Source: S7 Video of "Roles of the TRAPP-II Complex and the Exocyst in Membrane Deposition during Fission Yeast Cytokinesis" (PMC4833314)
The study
The authors use fast live imaging and electron microscopy of Schizosaccharomyces pombe to ask where membrane is added and removed as a cell divides in two, and which vesicle-tethering factors are involved.

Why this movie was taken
To follow one candidate factor, Trs120, a component specific to the TRAPP-II complex, in living cells. The cells express Trs120-3GFP and Rlc1-tdTomato (myosin regulatory light chain, marking the contractile ring and used to judge the stage of division); no mutation or drug treatment is stated. Two fields sit side by side, separated by a white line; they contain cells at different stages of cytokinesis. From their appearance, the upper row is Trs120 and the lower row Rlc1, both in greyscale. Only the middle focal plane is imaged, so a ring can appear as two spots. Trs120 was taken every 0.5 s and Rlc1 only every 30 s, for 2 min; the printed clock runs from 0.0 to 119.5 s. No scale bar.

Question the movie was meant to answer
Where is Trs120 in these cells, does it move and how, and does its behaviour differ with the stage of division?

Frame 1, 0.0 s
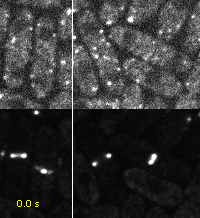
These fission yeast divide by tightening an actomyosin ring while building a septum behind it, so each cell must deliver new plasma membrane and wall-synthesising enzymes to the furrow. Secretory vesicles leave the trans-Golgi and travel along actin cables, carried by myosin V, or reach the membrane by other routes; tethers then hold them before fusion. TRAPP-II is known from yeast work as a Golgi-associated complex that activates Rab11-family GTPases. The experiment asks whether its subunit Trs120 stays on Golgi-like compartments or also travels to the division site, and whether this depends on stage.

Rlc1 shows rings at several stages. In the right field, one cell has two well-separated spots, a wide ring cut in cross-section, while its neighbour's spots almost touch, so that ring is well constricted. In the left field, one ring is partly constricted; the other is a central spot with faint arms, probably near closure, with some myosin left along the new membrane.

Trs120 forms discrete puncta over a diffuse cytoplasmic haze. Some lie near the wide ring's edges, others elsewhere in the cytoplasm or near cell ends. The larger ones are probably Golgi cisternae and the small ones perhaps vesicles, but one frame cannot separate these or show movement.

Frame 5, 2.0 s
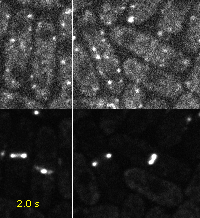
The Trs120 pool now appears to split by behaviour: some structures hold nearly still while others come and go within a second or two. The brightest punctum, in a neighbouring cell, and two large puncta in the lower half of the wide-ring cell barely shift over 2 s, as expected of Golgi cisternae, which are scattered and slow in fission yeast. Smaller puncta are short-lived. A row near the end of a cell beside this field's rings lasts about 1.5 s, then is mostly gone, so these are probably vesicles moving or drifting out of the single focal plane, although Trs120 could also be dissociating.

At the wide ring, two puncta persist close to one edge, while the one at the opposite edge fades. Residence near the furrow therefore varies, but I cannot yet follow a punctum travelling to it. Near the well-constricted ring, weaker spots only flicker.

The unchanged Rlc1 is the same 30-s sample, so it says nothing about constriction here.

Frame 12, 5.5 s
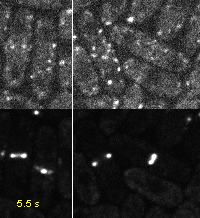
Trs120-bearing structures now gather at the division site, and more than one ring shows it. At the wide ring, the opposite edge that had lost its punctum gains signal again from about 2.5 s, and spots persist there through 5.5 s. The cluster just inside the lower daughter, present since the start, holds its place throughout, while the brighter punctum at the first edge slides slowly outward toward the ring over about 2 s, dimming later. In the partly constricted ring of the left field, a spot sits at each ring edge from 4.5 s.

These puncta are probably TRAPP-II on vesicles, or on trans-Golgi fragments, held where membrane is being added. The slow slide could be tethered drift rather than myosin V transport, which is usually faster. I still see no clear long-range run to a furrow.

The large puncta deep in the lower daughter stay put, supporting a Golgi identity. The well-constricted ring shows only weak, changing grains.

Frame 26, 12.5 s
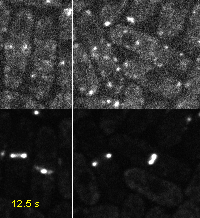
Trs120 keeps occupying the division site for many seconds, so these are not just chance passages. At the partly constricted ring, spots remain near both edges across most of this interval, flickering in strength, and both are there at 12.5 s. At the wide ring, two puncta flank the first edge until about 11.5 s, though the weaker drops out briefly near 10 s. The opposite edge fades and recovers, and the cluster just inside the lower daughter dims only at the end.

Residence this long suits several vesicles held one after another at the same spot, or a small Golgi element parked nearby, better than a single vesicle. In budding yeast a vesicle stays tethered for only about 5 s, and the longer times once reported are put down to hot-spots where vesicles tether in sequence (PMC9671497).

Away from rings, turnover is more abrupt: a bright punctum appears between 10 and 11.5 s near a neighbouring cell's end, probably by moving into focus. No run to a furrow is traceable. The well-constricted ring still lacks a stable focus, although one punctum holds in an adjoining daughter. Rlc1 has not been resampled.

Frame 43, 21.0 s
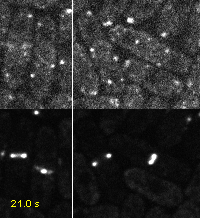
Trs120 occupancy at the division site is now ending at some places and beginning at others, so these associations last seconds to tens of seconds and are not permanent. At the wide ring, the opposite edge's punctum weakens from about 14 s and is nearly gone by 19.5 s, while the first edge's punctum dims briefly near 15.5 s but is still there at 21 s. The cluster inside the lower daughter loses its spot nearest the ring after about 15.5 s. Fusion and TRAPP-II release would explain these losses, but so would leaving the focal plane. At the partly constricted ring, discrete spots give way to broader, dimmer signal near both edges.

At the nearly closed ring, a punctum appears by 14 s beside one end of the trailing myosin and stays to 21 s. Delivery may therefore continue at the outer furrow after the ring has almost closed.

The well-constricted ring still has no strong focus at its tip. A small punctum does sit near the cortex beside that division plane from 16 to 21 s, perhaps delivery to the outer furrow, though it could be a passing vesicle.

Elsewhere, a large, slow structure becomes elongated by 18 s, probably a Golgi cisterna changing shape or a second one meeting it.

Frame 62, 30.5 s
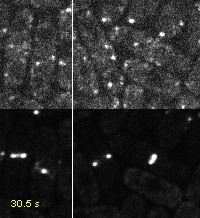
At the wide ring, a Trs120-bearing structure now travels along the furrow from one edge to the other, so the complex can be carried to the ring. The punctum beside the first edge, on the upper daughter's side, leaves at about 22.5 s, pauses midway from about 25.5 to 28.5 s, and is at the opposite edge by 30.5 s, having crossed more than half the cell's width without dropping out of view. While moving it makes roughly 0.3–0.4 µm/s if the cell is about 4 µm wide. That is slower than the 1.2 µm/s of exocyst puncta carried by myosin V to the cell tips (PMC3386988), so a slow, interrupted actin-based run or a drifting Golgi element could explain it. A weak spot already marked the opposite edge, so it joins an occupied site.

At the nearly closed ring, small puncta line up across the division plane at 22.5 and 26 s, and two flank the central myosin spot at 30.5 s. Delivery may therefore continue along the already-formed furrow, not only at the closing tip. The partly constricted ring regains a discrete spot at each edge from 26 s. Weak puncta lie at the outer furrow of the well-constricted ring.

The new Rlc1 sample shows each of the three open rings about 3–6% narrower, a change near the limit of measurement but in the expected direction. The nearly closed ring's trailing myosin weakens and one arm bends, probably as the ring disassembles.

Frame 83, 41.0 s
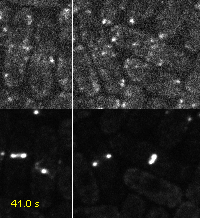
Trs120 is now leaving structures that had held it steadily, so its residence on large compartments is also limited. The large punctum deep in the wide-ring cell's lower daughter elongates at 32 s, weakens by 34 s and is gone by 37 s. In other fungi TRAPP-II activates Rab11 on late Golgi cisternae as they mature into secretory vesicles (PMC6946167), so maturation could explain this, as could drift out of focus. Bleaching alone would not, because other puncta brighten meanwhile.

At the wide ring, the punctum that crossed the furrow docks at the opposite edge and stays through 41 s, weakening from 36 s. A second punctum appears between the edges on the lower-daughter side at about 33 s, brightens, and lies closer to the division plane by 41 s. The bright punctum on the cortex just inside that daughter collapses within about 1 s near 40 s, leaving a weak remnant nearer the ring. A loss that sudden suits fusion or TRAPP-II release, though movement in depth is possible.

Both puncta flanking the nearly closed ring last until about 40 s, one strong and one weaker, probably tethered along the older furrow. Rlc1 has not been resampled.

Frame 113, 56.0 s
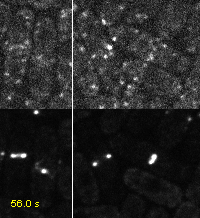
Trs120 is building up again at the wide ring, so tethering there seems to be renewed by repeated arrivals. At the edge facing the well-constricted ring, where the travelling punctum had docked, the signal weak at 41 s strengthens by 46 s, stays in place and is brightest near 56 s. Several vesicles clustering, or more TRAPP-II binding one compartment, would explain this. The punctum between the edges brightens but drifts deeper into the lower daughter. A clear spot is back at the other edge from 54 s.

The well-constricted ring now shows a candidate delivery. A bright punctum inside one daughter moves toward the division plane from 44 s, elongates by 51 s, and its signal comes to lie at the outer furrow and splits into smaller puncta by 56 s. Vesicles separating from a Golgi element could do this, as could unrelated puncta. Weak foci also mark both sides of the myosin near 50 s.

Beside the nearly closed ring, the stronger flanking punctum moves inward along the division plane from about 40 s and disappears after 46 s, consistent with delivery and then fusion or TRAPP-II release. The partly constricted ring keeps broad signal, reaching outside the myosin spots. Rlc1 has not been resampled.

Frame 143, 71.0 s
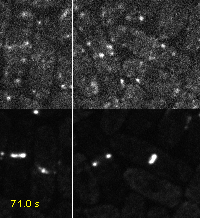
The wide-ring cell is turning over Trs120 at its furrow without emptying it. The strong punctum at the edge facing the well-constricted ring loses about a third of its signal between 61 and 64.5 s, then partly recovers in place. Just inside the lower daughter at the same edge a second punctum strengthens from about 58 s and is strong by 67 s. The other edge's spot flickers and falls to a faint remnant after 65 s. Vesicles fusing and being replaced would explain this, as would TRAPP-II exchanging on one compartment.

The punctum between the edges reverses: from 63.5 s it moves back toward the division plane, reaching about half its former distance. This slow wandering suits a tethered or diffusing Golgi element better than myosin V transport.

At the partly constricted ring, broad signal resolves into two spots outside the myosin, probably along furrow membrane already laid down. The well-constricted ring has a clear punctum at one side of its outer furrow from 66 s, and a bright one builds up inside the adjoining daughter.

New Rlc1 sampling shows the partly and well-constricted rings 8–9% narrower than at the start. The nearly closed ring's myosin is dimmer and lies as a short bar along the division plane, consistent with disassembly. A Trs120 punctum marks the outer end of that plane from about 56 s, brightest to 60 s and then weaker.

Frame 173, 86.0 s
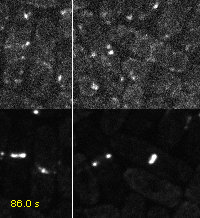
The well-constricted ring now receives a Trs120 punctum at its furrow. The bright structure in one adjoining daughter shifts onto the division plane between about 72.5 and 73.5 s, stops just outside the myosin, is brightest at 77–78.5 s and is gone by about 83 s. In budding yeast a vesicle tethers for about 5 s before fusing (PMC9671497), so arrival, tethering and fusion or TRAPP-II release would fit, although one structure fading as another comes into focus could look similar. The punctum at the other side of this outer furrow persists meanwhile.

The wide ring's two edges are again both occupied. At the edge facing the well-constricted ring, one punctum stays at the myosin and a second just inside the lower daughter for all 15 s. Signal strengthens at the other edge by 76 s and again from 82 s, beginning while the wandering punctum still lies elsewhere, so it is a separate arrival. That wanderer retreats into the lower daughter and largely fades by 81 s, so its approach did not end in visible delivery.

Small puncta line the nearly closed ring's division plane around 75–80 s, and one stays beside the myosin bar to the end of the interval, suggesting continued late delivery. One side of the partly constricted furrow keeps a clear spot while the other dims.

In a neighbouring cell, a diffuse patch condenses into a bright, sometimes double structure, probably late Golgi recruiting TRAPP-II, or cisternae coming into focus. Rlc1 has not been resampled.

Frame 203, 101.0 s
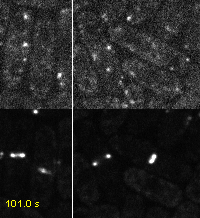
At the wide ring, Trs120-bearing structures now converge on one edge. The punctum just inside the lower daughter moves up to the myosin spot between about 88.5 and 96 s, and the two signals become one, which dims near 99 s and is compact again at 101 s. Its slow pace suits a tethered vesicle cluster or drifting Golgi element better than a fast myosin V run, and loss of one punctum could mimic merging. The other edge brightens by 91 s, then weakens by 101 s, so the two sides vary independently. In the lower daughter a new large punctum condenses from about 98 s.

The partly constricted ring keeps its punctum just outside one myosin spot. At the nearly closed ring, the punctum beside the bar slides to one end of it by about 90 s and stays to 101 s, and a fainter one marks the other end from 93 to 97.5 s, perhaps late delivery to the outer furrow. The well-constricted ring carries only weak signal beside its myosin.

The neighbouring cell's large structure compacts, then vanishes by 100 s, again suggesting transient Golgi association or focus loss. Resampled Rlc1 shows continued constriction: the wide, partly and well-constricted rings are about 6, 12 and 15% narrower than at the start. The nearly closed ring's myosin now dims no faster than the others.

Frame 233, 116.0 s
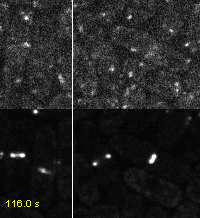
The wide ring is now losing Trs120 from both edges while the well-constricted ring gains it. At the edge facing the well-constricted ring, the compact focus formed by the apparent merger fades from about 106.5 s and is at background by about 110 s, ending an occupancy of that edge that had lasted since about 30 s. The other edge weakens more gradually, keeping a spot until about 114 s and a faint trace after it. Vesicle fusion, TRAPP-II release or focal drift could each explain this. The large punctum that had condensed in the lower daughter stays bright meanwhile, so focus loss across the whole cell is unlikely.

At the well-constricted ring, weak foci at the two sides of the myosin strengthen from about 104 s and are clear at 112–115 s. Vesicles are therefore probably being held at the ring itself at this later stage too. In fission yeast, TRAPP-II is reported to tether vesicles along the whole cleavage furrow (PMC12574955), which fits.

The partly constricted furrow keeps its punctum just outside one myosin spot throughout, so the cells are not changing in step. The spot at one end of the nearly closed ring's bar persists to about 108 s, then weakens. Rlc1 has not been resampled.

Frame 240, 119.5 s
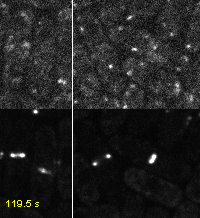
Trs120 now marks the more constricted rings while the wide ring keeps only a faint trace at one edge, so occupancy does not simply decline as rings tighten. At the well-constricted ring, signal still flanks the myosin, and a small punctum stands out at one side by about 118.5 s. At the partly constricted furrow, the persistent spot shifts outward along the furrow, broadens and dims, while weaker signal lies outside the opposite myosin spot, so both flanks are marked.

The large punctum deep in the wide-ring cell's lower daughter elongates, then compacts and brightens while shifting slightly toward the division plane. Its earlier dimming was therefore temporary, and a slow, reshaping Golgi element fits best.

Over two minutes, Trs120 appears both on probable Golgi elements and, intermittently, at every division site, at ring edges and along older furrow. One punctum was followed across the furrow of the wide ring and a few others moved short distances onto a division plane, but no fast run from deep in a cell was seen. Too few rings were followed to establish stage dependence.

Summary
Dividing fission yeast must add membrane and wall enzymes behind a tightening actomyosin ring, and tethers hold secretory vesicles at the furrow before fusion. Here Trs120, a TRAPP-II subunit, marked scattered, slow structures, probably late Golgi, and smaller puncta, probably vesicles, that came and went. At the wide ring, one punctum crossed the furrow from edge to edge (22.5–31 s), and the edge it reached then stayed marked until about 108 s; the other edge was marked more variably. A second punctum appeared to merge with that focus around 96 s. By the end only a faint trace remained at one edge. The partly constricted furrow was marked on at least one flank almost throughout. The well-constricted ring had outer-furrow puncta, a brief arrival (73–83 s), and foci on both sides of its myosin from about 104 s. The nearly closed ring lost myosin while puncta lined its division plane for seconds to tens of seconds. The three open rings narrowed by about 6, 12 and 15% over 90 s. Fusion was not resolved, and bleaching dims the later frames.

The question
The movie answers this partly. The location is clear: Trs120 occurs on cytoplasmic, probably Golgi, structures and on puncta at division sites of all four rings (12.5, 41, 86, 113 s). It moves: one punctum ran along the wide ring's furrow with a pause, at roughly 0.3–0.4 µm/s if the cell is 4 µm wide, and others shifted short distances onto a division plane (44–56, 73, 88.5–96 s) or wandered without delivery (41–81 s). I found no fast run from deep in a cell, and single-plane imaging would miss many, as would the noise for faint vesicles. Stage dependence is only suggested: bright edge puncta at the wide ring, signal at or just outside the myosin at the partly constricted ring, weaker signal at the well-constricted ring that rose late, and puncta along the older furrow near the closing one. With about one ring per stage, this could be cell-to-cell variation.

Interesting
1. Trs120 often lay outside the myosin, at the partly constricted furrow (71, 86, 119.5 s) and along the nearly closed ring's plane (22.5–46, 75–107 s). TRAPP-II may serve membrane already laid down, not only the leading edge; other work places TRAPP-II tethering along the whole furrow (PMC12574955). I am fairly sure of the position, less of its meaning. Image simultaneously with a plasma-membrane marker and an exocyst subunit, with volume stacks, at many rings.

2. A punctum crossed the wide ring's furrow and its destination stayed occupied for over a minute, while the other edge gained and lost signal independently (22.5–31, 86, 101 s). Some Trs120 structures may be carried along the ring to hot-spots that later vesicles reuse. I am sure of the crossing, unsure of the motor, since it was slower than known myosin V cargo (PMC3386988). Image rings face-on with fast stacks, with and without myosin V.

3. Large Trs120 structures reshaped, disappeared or dimmed and recovered (32–37, 86–100, 116–119.5 s). Golgi maturation with cyclic TRAPP-II binding could explain this, as could movement in depth; my confidence is low. Track Trs120 in three dimensions with early- and late-Golgi markers and a Rab11 (Ypt3) reporter.

